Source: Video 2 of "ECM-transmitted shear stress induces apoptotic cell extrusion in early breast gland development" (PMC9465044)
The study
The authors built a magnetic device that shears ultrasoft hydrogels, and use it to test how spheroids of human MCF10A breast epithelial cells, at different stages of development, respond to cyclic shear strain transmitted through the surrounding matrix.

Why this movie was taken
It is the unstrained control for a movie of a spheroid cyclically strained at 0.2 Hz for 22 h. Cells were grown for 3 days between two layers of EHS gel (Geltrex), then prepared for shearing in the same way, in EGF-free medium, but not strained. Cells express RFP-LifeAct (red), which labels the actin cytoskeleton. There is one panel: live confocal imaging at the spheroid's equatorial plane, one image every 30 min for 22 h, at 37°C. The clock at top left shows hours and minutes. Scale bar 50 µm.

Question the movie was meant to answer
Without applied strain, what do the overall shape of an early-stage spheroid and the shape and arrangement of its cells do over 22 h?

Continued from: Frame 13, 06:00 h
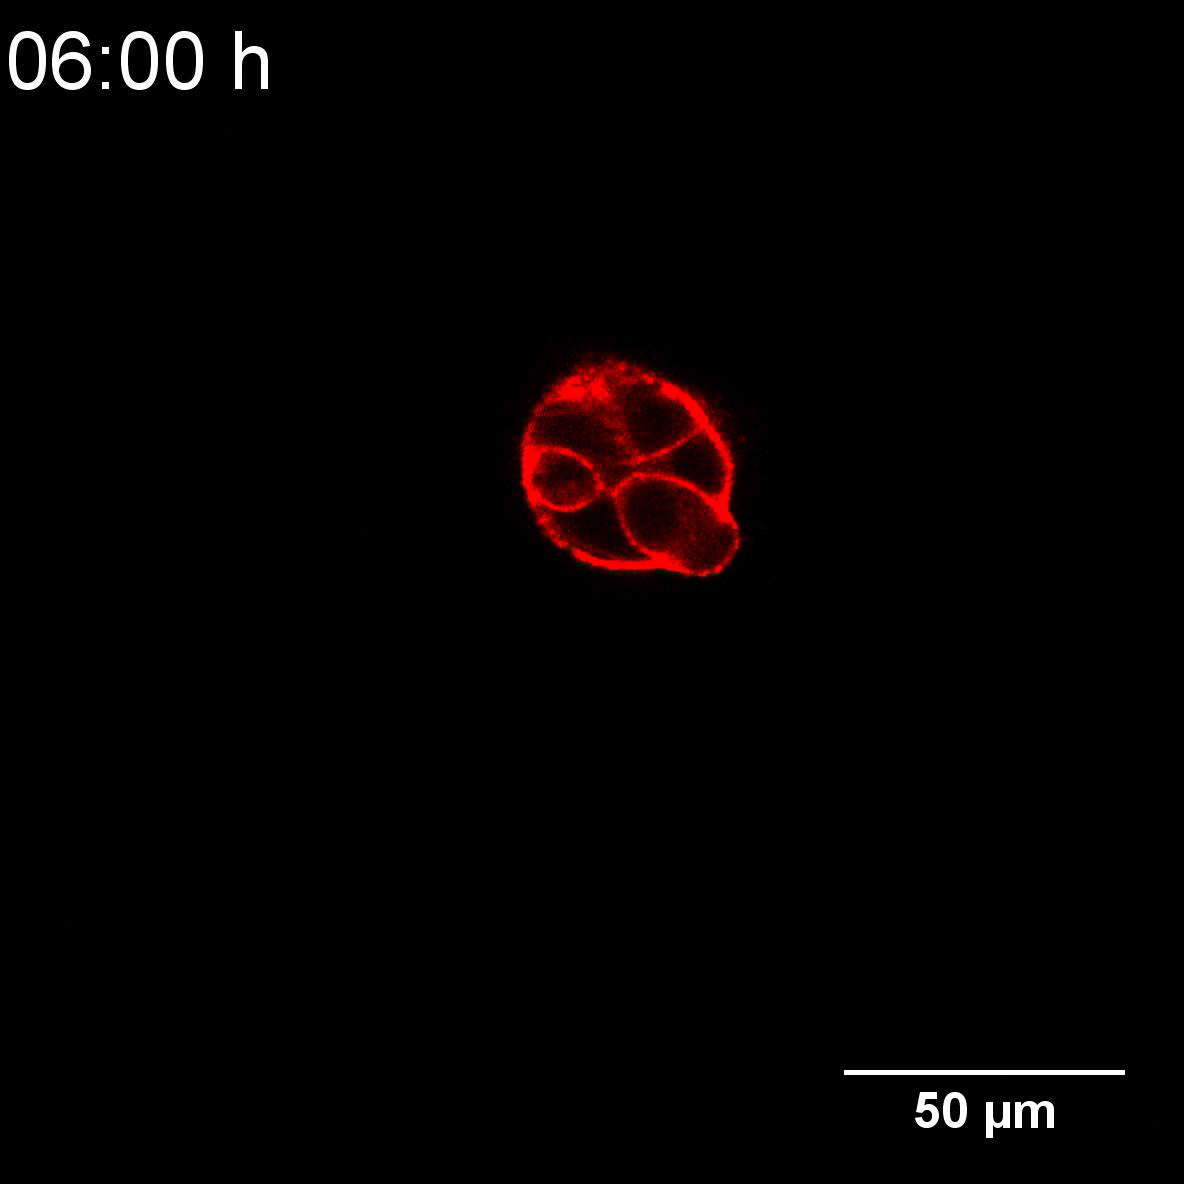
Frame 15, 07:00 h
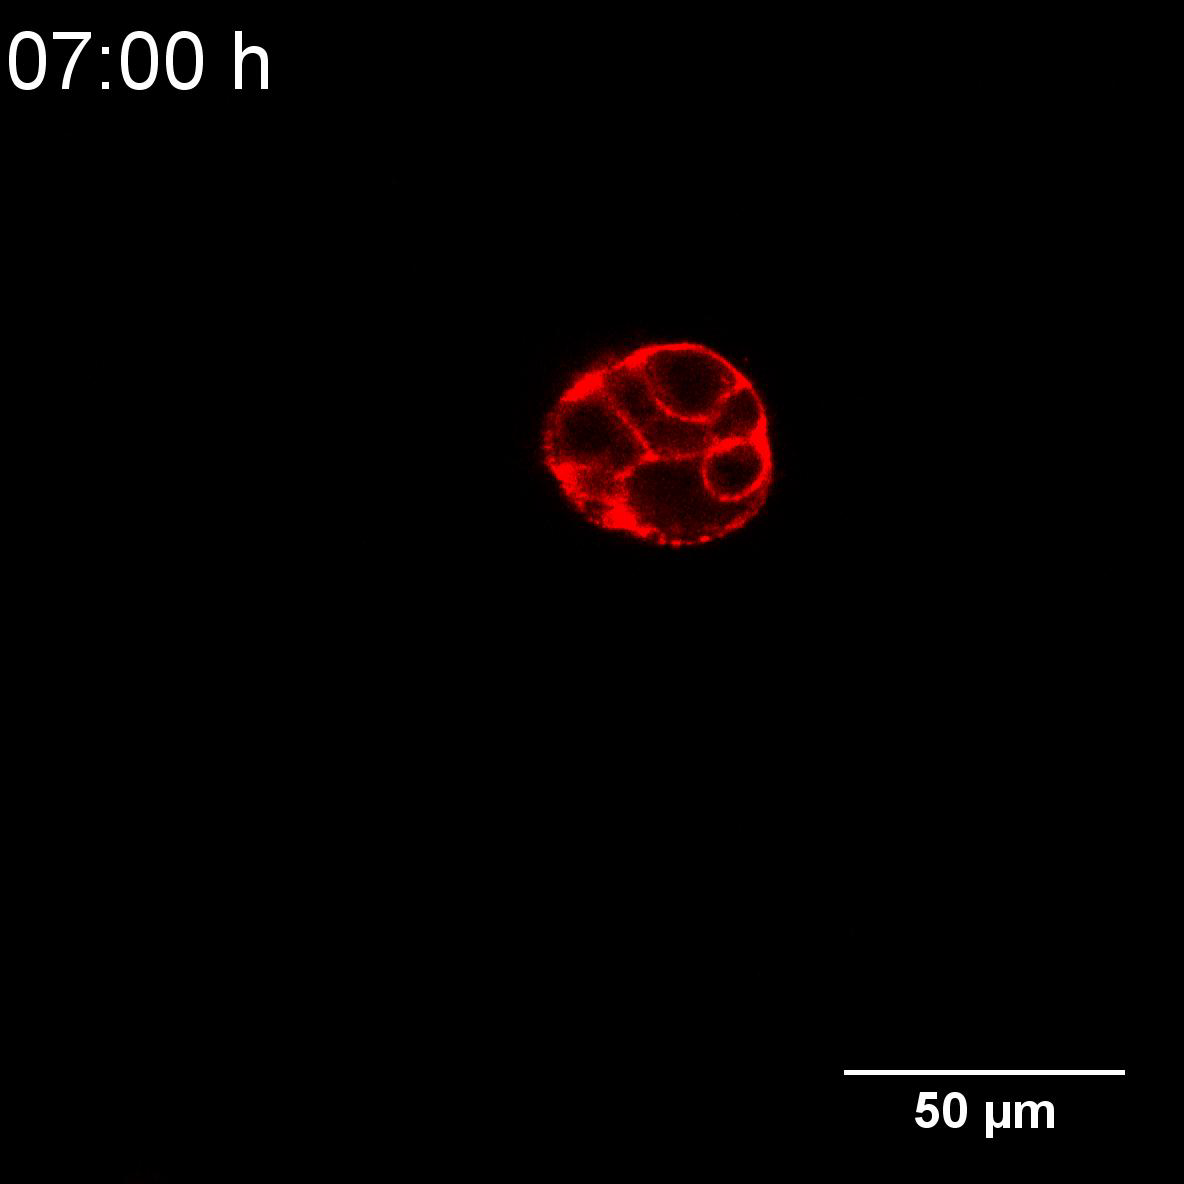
The bulging cell is drawn back into the spheroid rather than extruded. By 06:30 it has become a nearly perfect sphere about 18 µm across, with a smooth, even actin cortex that indents its neighbours. Such rounding fits a stiffened cortex and raised pressure, as in mitosis, so the bulge at 06:00 may have been early rounding against soft gel.

By 07:00 two smooth-edged profiles occupy that side: an oval one at the top, about 16 by 13 µm, and a round one at the right, about 11 µm. They could be daughters, since a cell in early mitosis can finish dividing without EGF. But no furrow or chromosomes are seen, and another small profile lies between them. Continued counterclockwise rolling could instead have carried the round cell upward and brought a new one into the plane.

The outline is again compact, about 40 by 36 µm, with patchy basal actin. Local shape changes evidently recover without external strain, and no cell invades or leaves.

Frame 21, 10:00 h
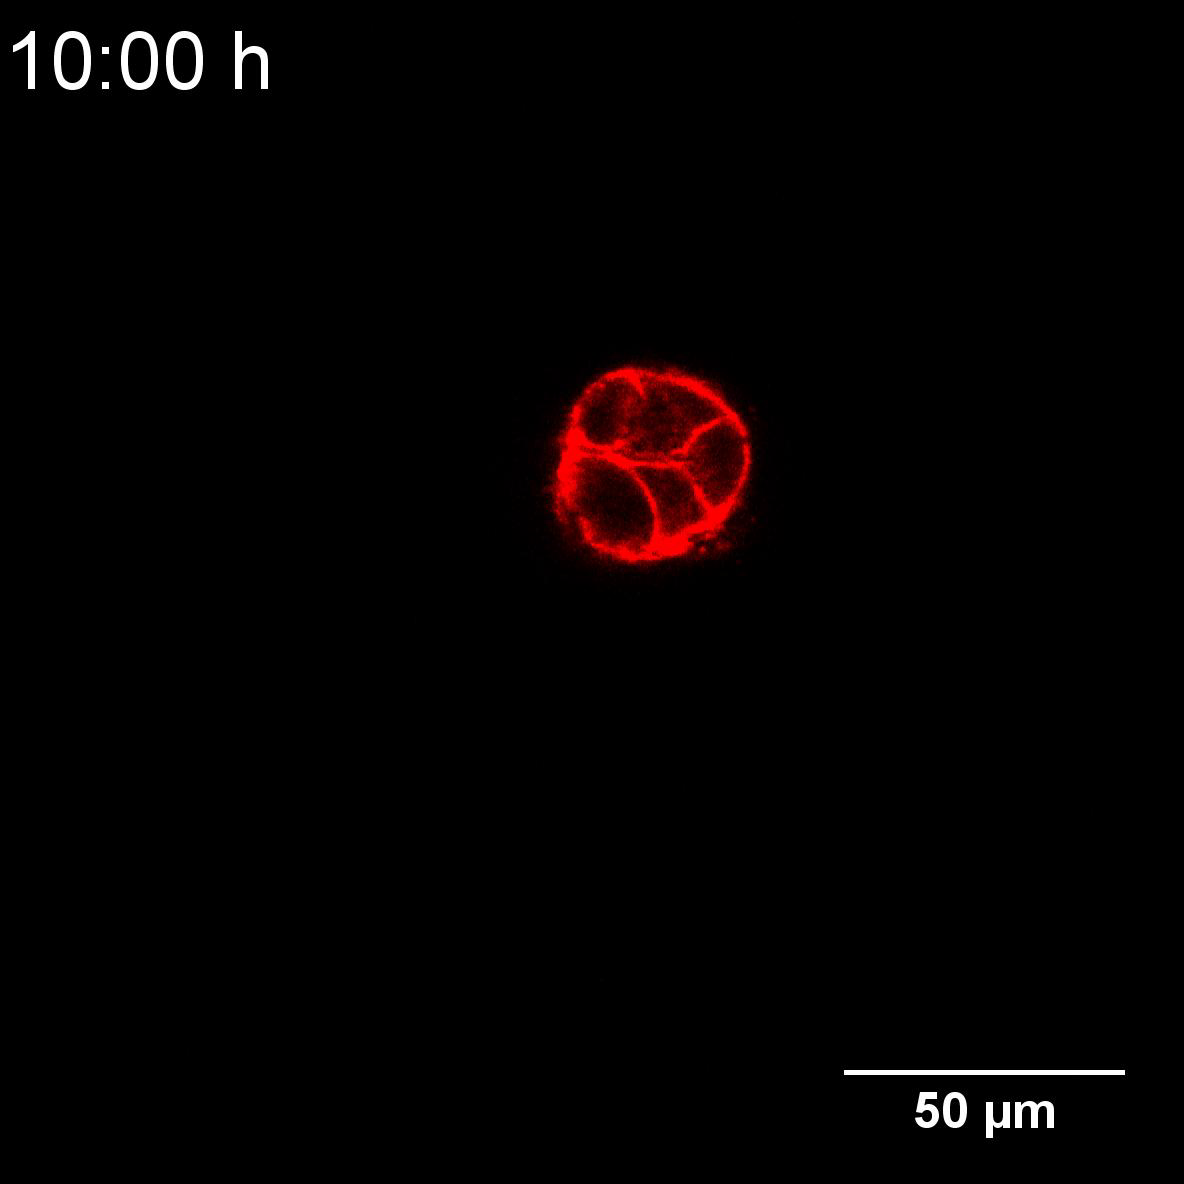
The spheroid keeps rotating without external drive while single cells deform and settle back. By 07:30 a smooth, round cell of about 18 by 16 µm bulges roughly 7 µm out of the top, between thick actin corners on its neighbours. It is probably the cell I saw as an oval at 07:00, which weakens my suggestion that the oval was a daughter. Raised pressure, perhaps from mitotic rounding, again fits. By 08:00 the bulge is gone and wedge-shaped cells fill the top. Division or rolling out of plane could explain this; no furrow is seen.

From 09:00 the turning is easiest to follow: the long contact across the cluster swings from steep to nearly level, the upper cell moves to the upper left and the left-hand cell to the lower left, all counterclockwise. The junctions turn together, as expected of cohesive crawling on the matrix. By 10:00 the outline is round again, about 35 µm across. Actin specks outside the lower-right cortex may be short protrusions or grazed cortex, not invasion.

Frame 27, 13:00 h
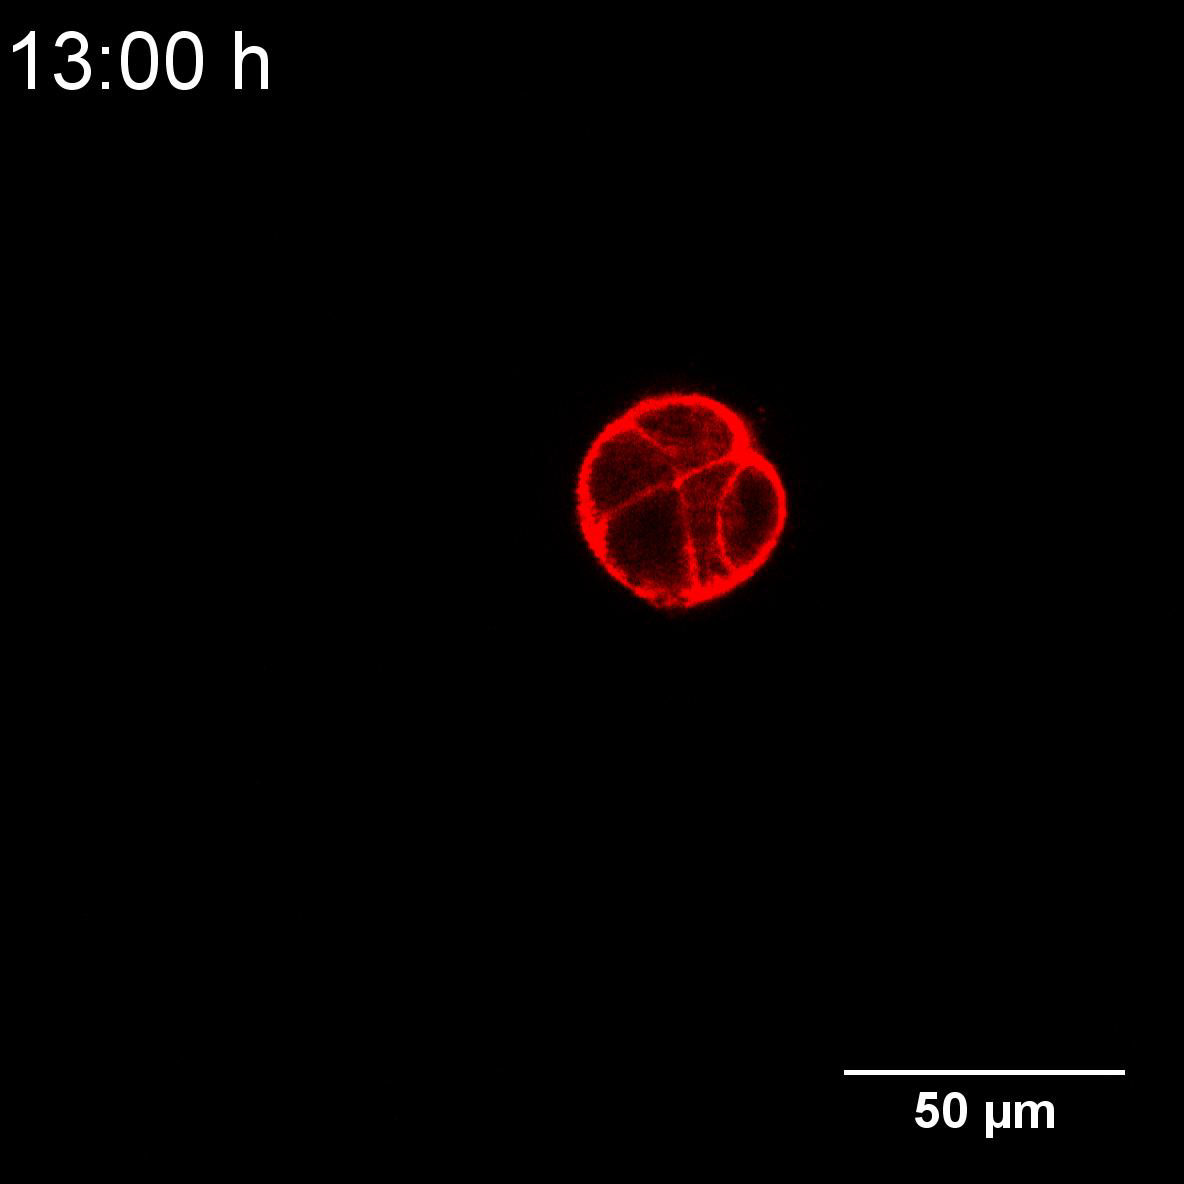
The spheroid keeps rotating counterclockwise without applied strain while its cells adjust their packing, but by 13:00 not all of it follows. The turning is clearest from 12:00 to 12:30, when the contact running inward from the left rim swings through about 30°. In the next half hour that contact and the uppermost cell advance only 10–15° further, while the right-hand cell stays put or slips slightly clockwise. A tilted axis or some neighbour sliding must therefore add to the turn.

At 11:00 a smooth, round cell about 14 µm across protrudes a few µm from the base; by 11:30 it is a broader dome held inside a stretched outline, about 41 by 36 µm. By 12:00 the outline is round again. This is the third such bulge, so one rounded cell may be being carried around repeatedly. That weakens my mitosis suggestion, though division remains possible.

By 13:00 a smooth, oval cell on the right meets the top cell at a shallow, actin-rich notch, suggesting local cortical tension. Matrix-facing F-actin is thick and more continuous; the regular teeth at 11:00–12:30 also edge inner contacts, so are probably scan jitter. No lumen or invasion appears.

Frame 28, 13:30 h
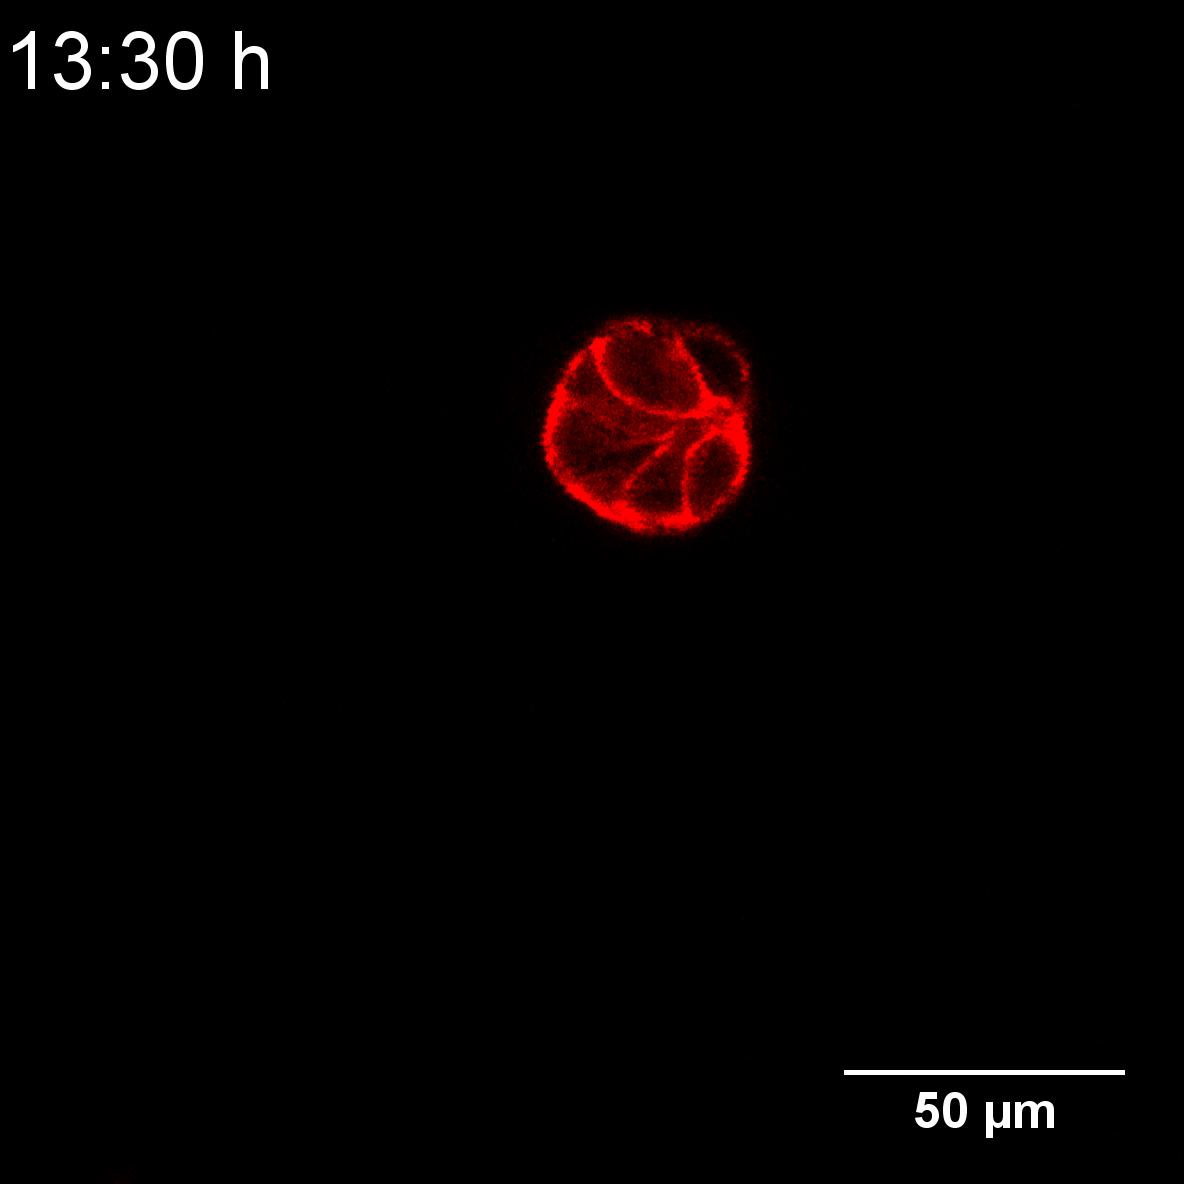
The spheroid's steady counterclockwise turn falters, and different cells come into the imaged plane. The oval cell on the right now sits lower, and the actin-rich notch above it has shifted about 30° clockwise, while the top cell's left corner barely moves. A tilt of the rotation axis is likelier than a simple reversal. Focus change could also contribute, because the whole cluster jumps about 15 µm.

The top cell now has a deeper, domed profile, and a thin-rimmed cell appears between it and the notch. Division of the top cell could produce that pair, but its profile grows rather than halves and no furrow is seen, so rolling fits better. Several contacts converge on the notch, which supports a tensioned junction there, though LifeAct cannot show the force.

Matrix-facing F-actin, nearly continuous at 13:00, is now thin over these two cells and thick at the left and base, so that continuity was temporary or specific to that plane. The outline remains about 37–39 µm across, with no lumen or invasion.

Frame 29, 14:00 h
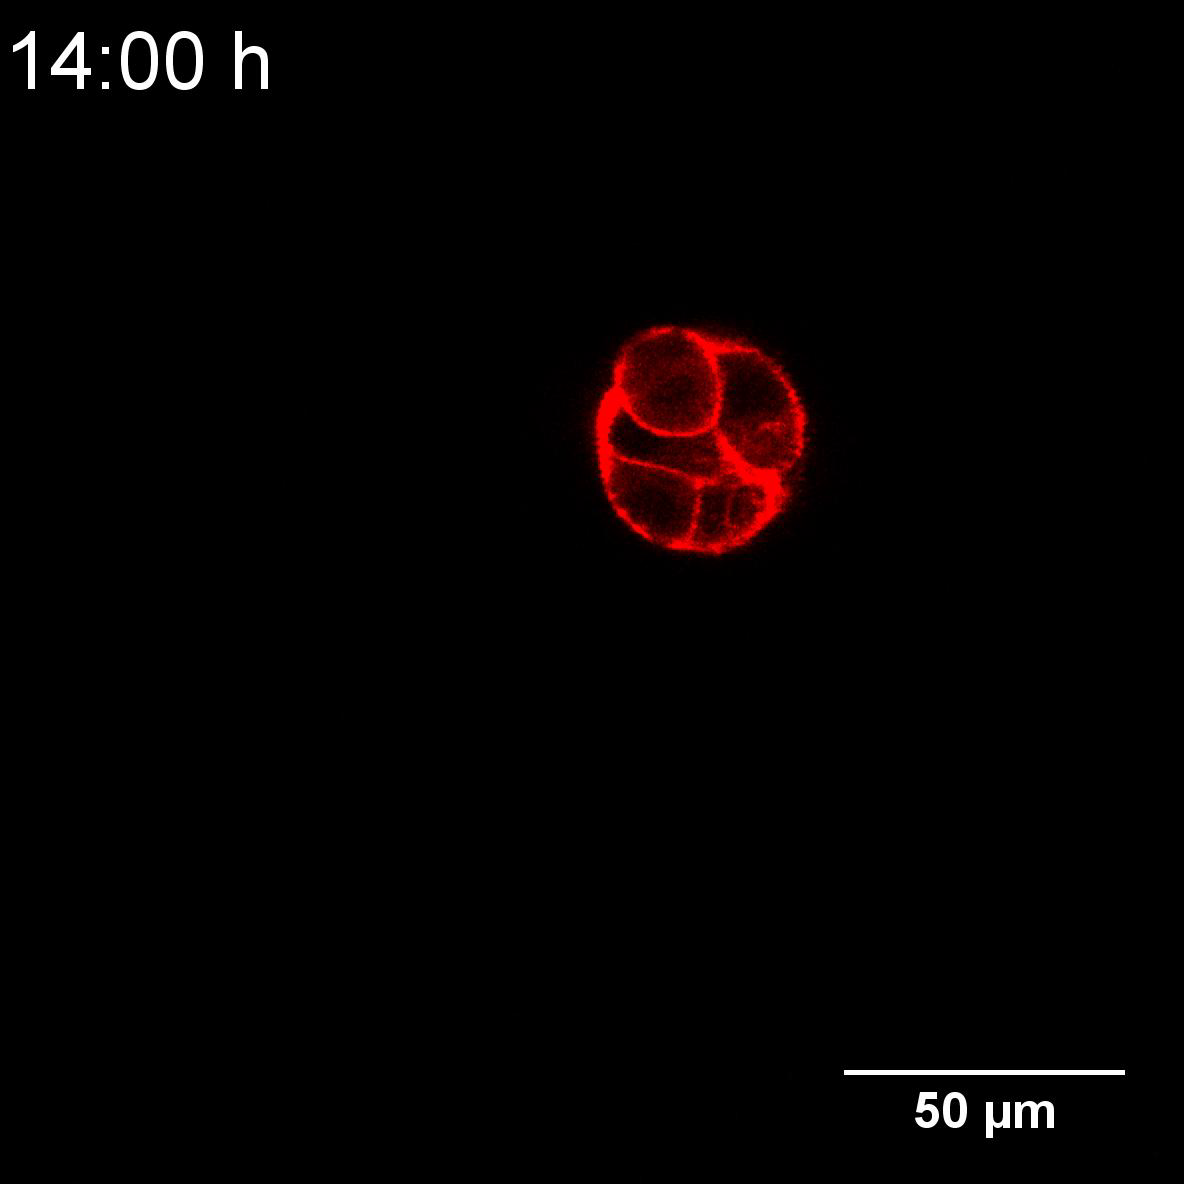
The spheroid keeps rolling, but turning in the image plane cannot explain this step. The actin-rich notch moves another 35° or so clockwise while the top cell's left corner moves about 30° counterclockwise, so the two upper cells now span roughly half the rim. Rolling of both cells further into the plane is the likeliest cause; real swelling or a focus change could add to it, and the cluster again shifts by about 10 µm.

The top cell also rounds up, from an oval to a smooth near-sphere about 19 µm across that indents its neighbours and bulges slightly into the gel. This fits a stiff, evenly tensioned cortex, possibly mitotic rounding, although an intact nucleus cannot be judged with LifeAct. Both upper profiles have grown, which further weakens division as the source of the pair.

F-actin stays thick at the notch and along the left rim and thin over the rounded cell. The cluster remains cohesive, about 37 by 40 µm, without invasion.

